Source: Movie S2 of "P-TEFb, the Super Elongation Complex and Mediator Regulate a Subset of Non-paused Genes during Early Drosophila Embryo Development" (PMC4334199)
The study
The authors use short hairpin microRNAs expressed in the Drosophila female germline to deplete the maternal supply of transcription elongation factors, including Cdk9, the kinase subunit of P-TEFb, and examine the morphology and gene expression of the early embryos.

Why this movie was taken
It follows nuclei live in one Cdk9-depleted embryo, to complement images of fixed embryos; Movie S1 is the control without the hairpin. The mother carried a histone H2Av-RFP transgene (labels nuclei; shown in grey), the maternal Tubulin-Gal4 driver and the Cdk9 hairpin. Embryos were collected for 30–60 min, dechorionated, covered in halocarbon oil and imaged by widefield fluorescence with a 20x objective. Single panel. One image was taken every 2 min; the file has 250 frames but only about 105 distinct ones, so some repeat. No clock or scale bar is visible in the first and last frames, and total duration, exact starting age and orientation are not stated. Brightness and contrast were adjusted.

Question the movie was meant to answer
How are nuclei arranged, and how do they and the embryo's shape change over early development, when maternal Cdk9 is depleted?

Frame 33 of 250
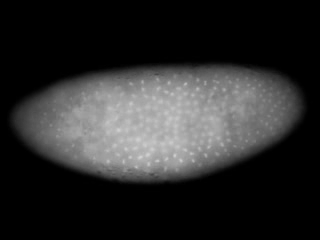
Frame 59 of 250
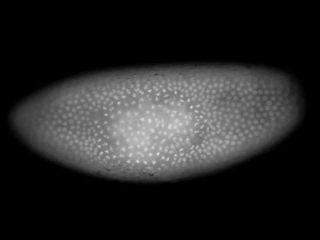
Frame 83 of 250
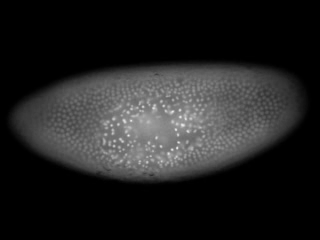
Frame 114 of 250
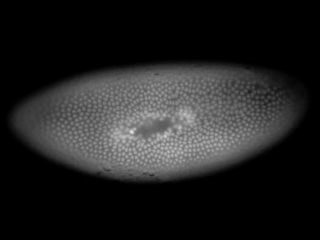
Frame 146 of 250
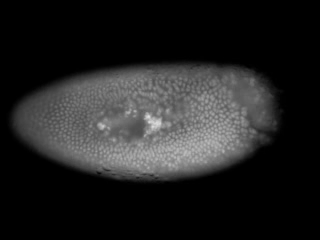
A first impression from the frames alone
Nearly nucleus-free cytoplasm in the gap brightens and darkens in step with the cycles around it. Seen: the central patch glows at frames 57-64, is dark at 71, glows again at 78-83, and darkens again from about 86 to 100. Earlier, dark patches sit near the fronts at frames 43-50. The changes track the two mitoses, yet the centre of the gap holds few or no nuclei in focus. Known: Cdk1 cycles drive cortical contraction and yolk or cytoplasm flow, and cytoplasmic oscillation can persist without nuclei in fly egg extracts or explants. Inference: the cortex in the gap may keep cycling autonomously, or be entrained by its neighbours, pushing yolk up and letting it recede. The earlier notes treat the glow as static yolk near the cortex.

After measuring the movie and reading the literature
Bare patch brightens during nearby nuclear divisions
In one fly embryo a patch at the surface brightened and blurred twice while neighbouring nuclei divided, only once after it had lost its nuclei, and since tissue full of nuclei also brightens around division this does not show that bare cytoplasm keeps its own clock.

The test that would decide this, z-stacks or a Cdk1 or yolk marker in several embryos with gaps, cannot be run here. Two tests that could be run came out partly against my own reading, and I put them first. Over the whole embryo the time of brightening does not follow the time of local division (48 tiles, rho -0.15 and -0.18, not significant), and nucleus-filled tissue far from the gap brightens without blurring. A brightness pulse or focus shift sweeping the entire embryo is therefore not shown.

What is seen is narrower. At the centre of the gap, brightness climbs to 185 at frame 62, drops to 114 at frame 71, returns to 138-143 at frames 76-83 and falls to the low 80s by frame 95. The surrounding embryo dims while the spot brightens at the second pulse, so exposure is excluded. But only one of the two pulses happens in bare cytoplasm. During the first, the patch still holds the last nuclei to divide; they blur, many leave focus, and a bare area 8-12 pixels in radius appears from frame 64.

At the gap itself, brightening goes with blur in 9 of 12 tiles in the first wave and 11 of 12 in the second, against 5 of 12 in a quiet period, while the ring of nuclei around it is sharp at frames 62 and 83 and only somewhat softer at 81. I infer that this piece of surface moves vertically relative to the focal plane, with fluorescent cytoplasm or yolk beneath; that is the likeliest single cause, at about 45 percent, and untested. Around mitosis 13, 16 of 17 far tiles brighten by at least 4 percent, against 2 of 17 in the quiet period. Brightening near division is thus not special to bare cytoplasm. Histone released from dissolving nuclei is a serious rival, at about 30 percent, although total light in those tiles also rises, which simple release does not predict.

The control has no such gap, so the gap pulse cannot be tested there; its nucleus-filled surface does brighten around mitosis 13 in 37 of 44 tiles, with the caution that its centre also fluctuates when quiet.

The nearest paper, on heat-stressed Histone-RFP embryos, reports colliding waves, holes and nuclear displacement locked to the waves. The source paper reports central fallout, suspects the histone transgene and sees it in controls too. What remains new is one brightening of one bare patch in one embryo, with no evidence that it is autonomous or depends on Cdk9.

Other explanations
1. Soluble H2Av-RFP released at nuclear-envelope breakdown and re-imported, spreading into the gap: about 30%. For: far tissue brightens without blur around mitosis 13 in 16/17 tiles; in pulse 2 the gap's dim floor rises (p10 116 to 126, f71-81) while total light within 20 px falls (148 to 142). Against: tile mean also rises >=2% in 17/17 far tiles, which pure redistribution would not give; total within 20 px rises in pulse 1 (160 to 177); PMC6089599 says the vast majority of mitotic H2Av signal is on chromosomes.
2. Fallen or sinking nuclei glowing below focus: about 12% as main cause. For: nuclei leave focus at f62-64, a soft bright spot lies under the patch at f78-83, authors call it nuclear fallout. Against: a broad smooth glow that fades within 2-3 images.
3. Autonomous Cdk1/cortical cycling in bare cytoplasm: about 7%. Not excluded; the patch is 8-12 px in radius, ringed by dividing nuclei, with one bare pulse. Entrainment by neighbours is simpler.
4. Exposure, scaling or whole-stage drift: under 5%; gap and surround change in opposite directions and the ring is mostly sharp. Spill from ring nuclei is disfavoured, as ring light falls while the gap rises.

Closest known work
Nearest: PMC13197460 (opened), Histone-RFP embryos at 29 C. Same: polar mitotic waves colliding at the centre, clustered nuclear loss giving holes, nuclear displacement normal to the cortex locked to those waves. Differs: heat, 3D imaging, displacement towards the cortex; no hole brightness in the passages read. Left as new: only that one bare patch in one embryo brightened once during mitosis 13, cause unknown.
PMC10645513 (opened): cortical contractions drive flows in cycles 4-6, much smaller from cycle 7, which weakens a strong-flow reading here.
PMC6089599 (opened): mobile H2Av pool on lipid droplets.
PMC10911390 (opened): centrosome duplication continues in gnu embryos; nucleus-free asters; autofluorescent yolk.
PMC3616919 (opened): polar waves and a slower middle.
PMC6499673 (Deneke 2019) not in the open collection; the yo-yo nuclear movement paper searched for, not found.

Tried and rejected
Exposure/rescaling and repeated frames. Embryo-wide travelling brightness pulse: proposed from the kymograph, failed the tile timing test in this movie (rho -0.15 and -0.18, n.s.), though the control's mitosis 13 passes (rho 0.45, p 0.002). Embryo-wide defocus: failed in far tissue. Outline area as a contraction proxy: slow drift, no clear pulses. First motion script failed; rerun and checked with synthetic shifts; anaphase steps unreliable. Not runnable: z position, yolk or Cdk1 readout, more embryos with gaps, phase from more cycles.

